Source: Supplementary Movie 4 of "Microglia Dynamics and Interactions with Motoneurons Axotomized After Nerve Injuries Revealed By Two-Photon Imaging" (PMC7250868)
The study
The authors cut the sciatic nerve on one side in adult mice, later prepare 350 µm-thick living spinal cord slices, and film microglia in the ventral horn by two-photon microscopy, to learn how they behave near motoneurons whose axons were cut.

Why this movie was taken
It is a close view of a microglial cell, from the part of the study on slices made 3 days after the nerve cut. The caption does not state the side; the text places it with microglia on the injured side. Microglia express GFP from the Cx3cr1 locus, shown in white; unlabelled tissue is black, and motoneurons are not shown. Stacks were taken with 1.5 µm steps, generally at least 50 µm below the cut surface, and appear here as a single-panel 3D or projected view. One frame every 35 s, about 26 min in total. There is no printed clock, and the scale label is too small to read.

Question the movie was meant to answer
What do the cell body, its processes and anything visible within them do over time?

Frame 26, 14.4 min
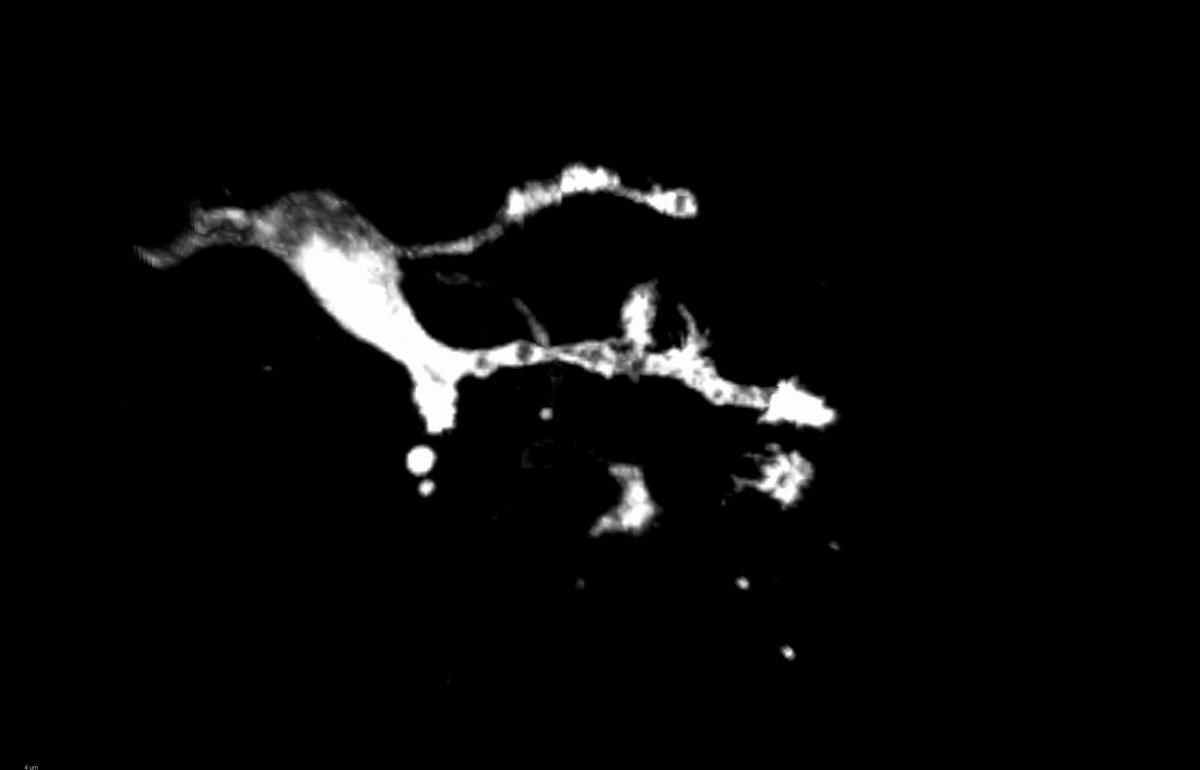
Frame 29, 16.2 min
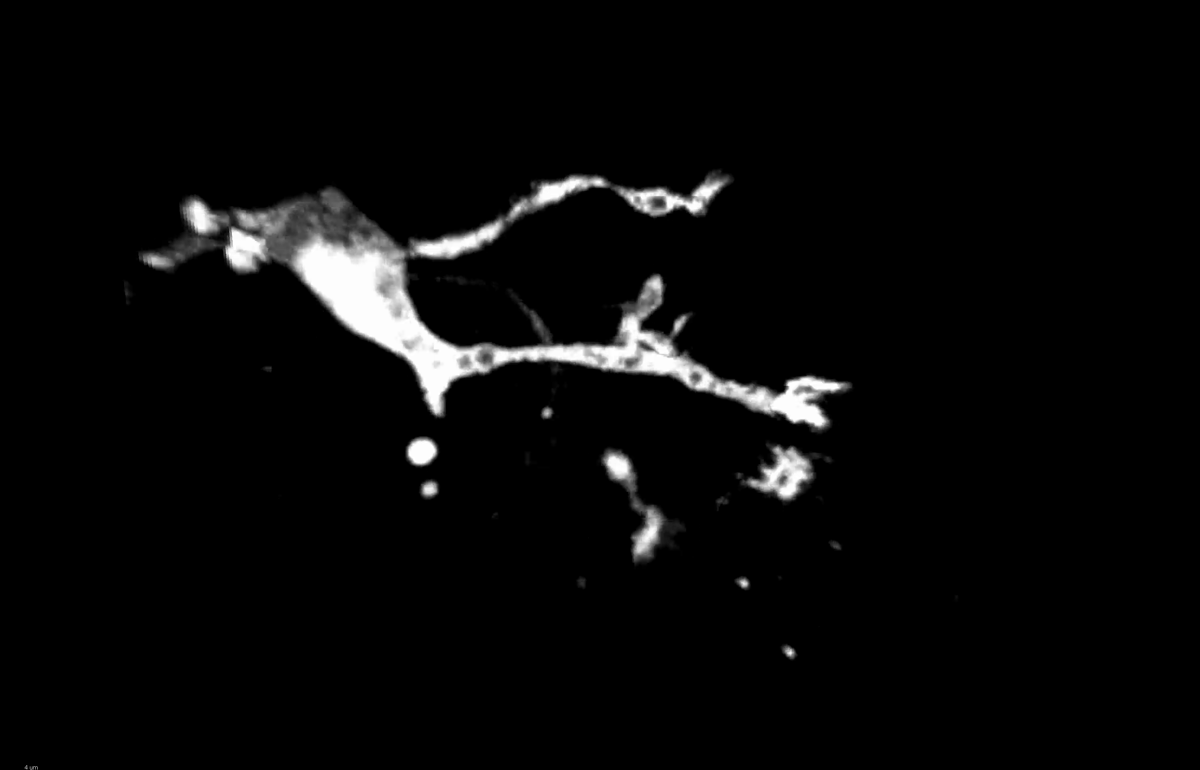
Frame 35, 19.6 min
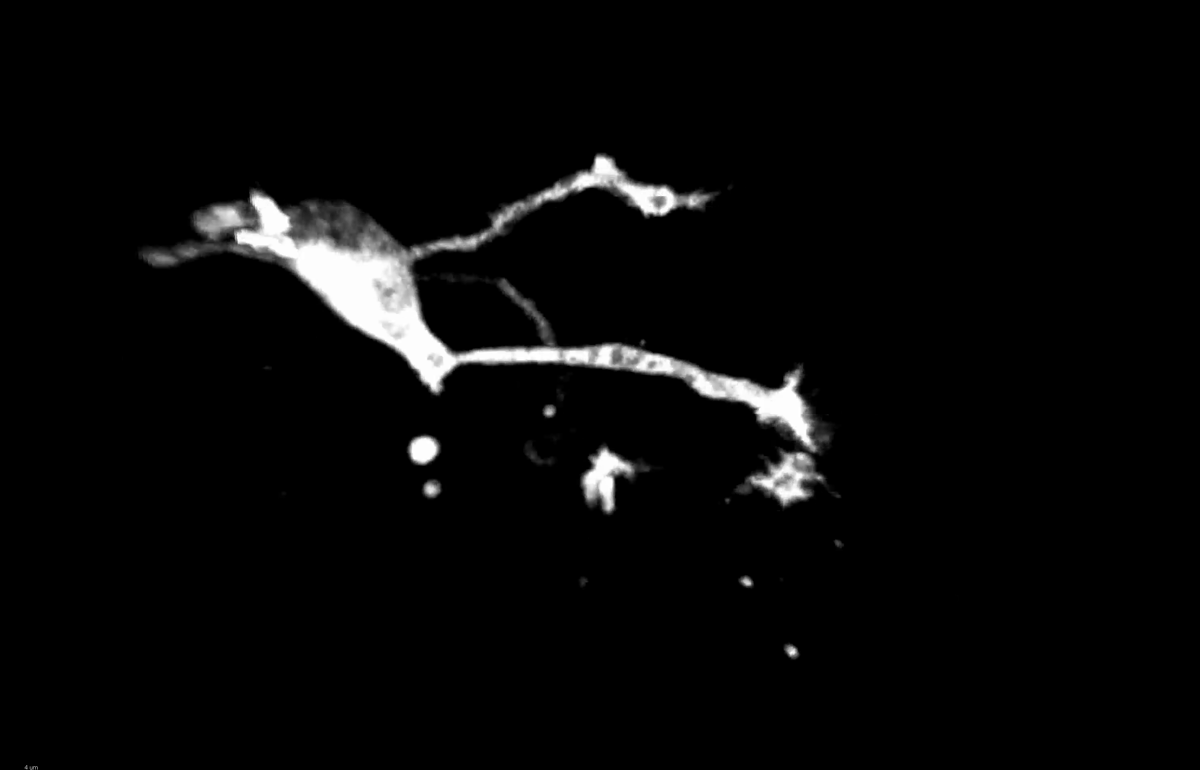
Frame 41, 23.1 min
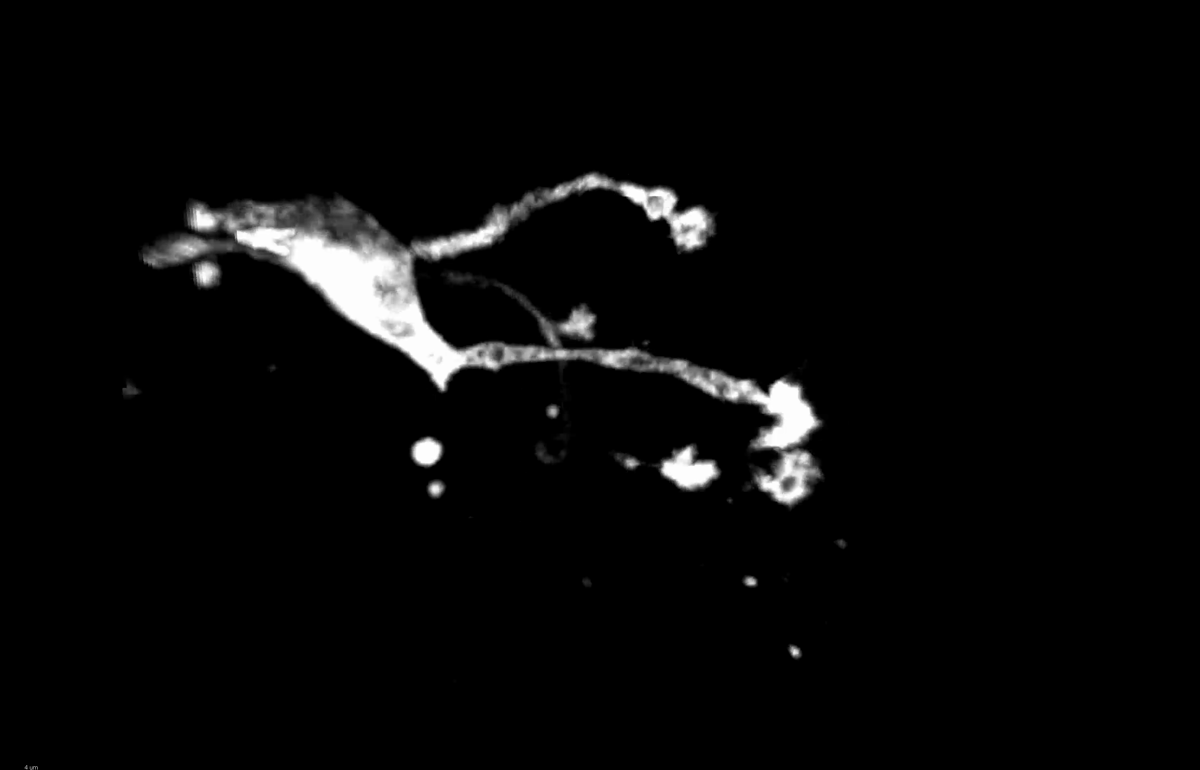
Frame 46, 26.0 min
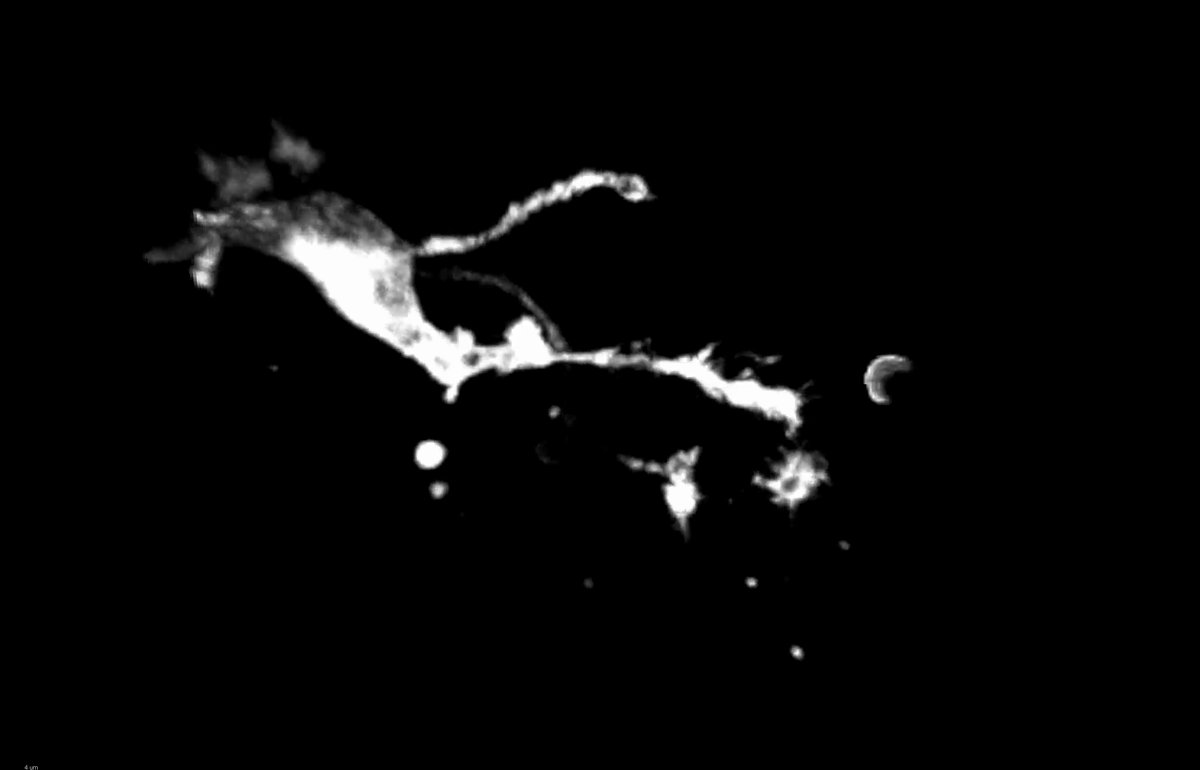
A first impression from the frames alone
Successive vacuoles slow at the same place, the neck where the process joins the body, suggesting an entry checkpoint. Frames: after about 13.9 min the two inner vacuoles move inward together. The gap between them closes until they nearly touch at about 16.2 min, and both then creep forward slowly until about 17.3 min. The outer vacuole crosses the shaft in large, fairly even steps from about 18.5 to 22.5 min, then takes ever smaller steps and almost stalls in the same short stretch by 24.3-26.0 min. The innermost vacuole had also rested near there for most of the first 14 min. Inference: the neck may be a sorting or docking zone, a change in microtubule polarity or density, or a crowded or narrow stretch. The notes treat the last slowing as an isolated event; repetition by vacuoles at different times points to a property of the place.

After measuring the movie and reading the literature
Microglial vacuoles pause in several different places
In one immune cell from an injured mouse spinal cord, three tracked compartments moving along one arm each stopped and started at different places, so a shared checkpoint at the cell body is not shown, although two of the three did lose speed in the last stretch before it.

What could not be tested comes first: depth, cytoskeleton and repetition. There is one cell, one process and three tracked compartments, in a projected view, and 0 of 3 other movies opened gave a comparable event.

Three days after nerve injury this spinal microglial cell carries small dark compartments, which the authors call phagosomes, towards its body. The first reader proposed that successive ones slow at the same neck. I followed three in a drift-corrected kymograph and relative to the trunk edge.

Part of the description is real. The two inner compartments close to about 21 px and move in together. The outer one crosses the shaft at about 4 um/min and slows gradually to about 0.5 um/min. Two of three, the second and the outer, lose speed in the same 20-25 px near the body, which favours the reader.

The shared place is not supported. The innermost rested 2-3 um further out than the outer one's slow stretch, and ran fast near that stretch. The other two crossed its resting zone in about a minute. The second sped up again where the outer was slowest. Residence times did not correlate, and shuffling each track's steps made both the second and outer this slow 12% of the time, so the neck is not shown to be special; both tests have low power. The longest halts were elsewhere on the shaft. The innermost reached the neck only at 4-5 minutes, seemingly from a side branch.

The best reading is ordinary stop-and-go transport with arrival or queueing. The second compartment slowed behind the first and sped up once it was lost, one event. The outer slowed with nothing visible ahead, so queueing does not cover it. A neck that is narrow when empty, tilt in depth, or a true docking zone all remain possible. All mechanisms here are inferred.

The nearest opened paper, PMC5719076, reports long pauses of 2 um phagosomes in cultured macrophages and passive phases at the nucleus. PMC9674339 shows zebrafish microglia carrying phagosomes from branch tips to the body. What is left as new is pause positions for three vacuoles in one adult mouse cell.

In the source paper, Fig 3h, the legend and the text report inward travel and disappearance at the body. Figs 3 and 4 plot no phagosome speed or pause. By eye, the Fig 3h arrowhead may mark different compartments in different panels; this is unchecked inference.

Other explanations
(1) Checkpoint or docking zone at the neck, about 10%. For: V2 and V3 (2 of 3) lose speed between x about 480 and 456. Against: V1 rested 2-3 um further out and ran fast there; V2 sped up where V3 was slowest; V2's slowing overlaps contact with V1; V3 already slows from x about 507; longer halts mid-shaft; shuffle test 0.12 for V2 and V3 together. V3's entry is never seen because the film ends.

(2) Narrow or awkward neck, about 9%. For: when empty, x=455-465 was 9-15 px wide in frames 34 and 37, mostly narrower than the 15-20 px mid-shaft, against a hole about 15 px across. Against: 22-28 px wide as V1 and V2 went through, partly because they were there. Widths were noisy.

(3) Projection or motion in depth, about 9%. For: single projected view; the shaft may tilt where it joins the trunk. Against: only that V2 and V3 still look fast at x=485-500. Cannot be excluded without the stack.

(4) Process-wide change in transport, about 2% as main cause. For: V1, V2 and V3 all move inward over frames 24-28 (17, 38, 16 px). Against: V1 and V2 had already moved in 17 and 40 px over frames 13-21 while V3 did not move, so the onset is not newly shared.

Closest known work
Nearest opened: PMC5719076 (passages), macrophage phagosomes of 1-3 um. Same: inward transport with extended pauses, passive phase after reaching the nucleus, speeds near 2 um/min. Differs: cultured macrophages with beads, no long processes.

PMC9674339 (opened at passages): zebrafish microglia form phagosomes at the tips of long extensions and carry them to the body. Same: branch-to-body transport. Differs: developing brain; no pausing or neck analysis in the passages read.

Not opened, search abstracts only: PMC9512794, PMC11130734, PMC12937800 (phagosome motility, bidirectional movement, pause-and-run); PMC13137944 (microglial microtubules on activation).

Left as new: only pause positions and speeds of 3 vacuoles in one adult mouse spinal microglial process.

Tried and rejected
A darkest-pixel tracker slipped onto the background and was discarded; enclosed-hole detection recovers the plainly visible V2 in most of frames 1-13. The first width measure broke on holes; a filled-mask version was still noisy. Debris drift was corrected and trunk movement checked; neither explains the slowing. No repeated frames: every frame difference is non-zero. My earlier idea that all three vacuoles first start inward together was rejected: V1 and V2 had moved before. The trunk is saturated, so entry cannot be seen. Other movies gave no usable event.

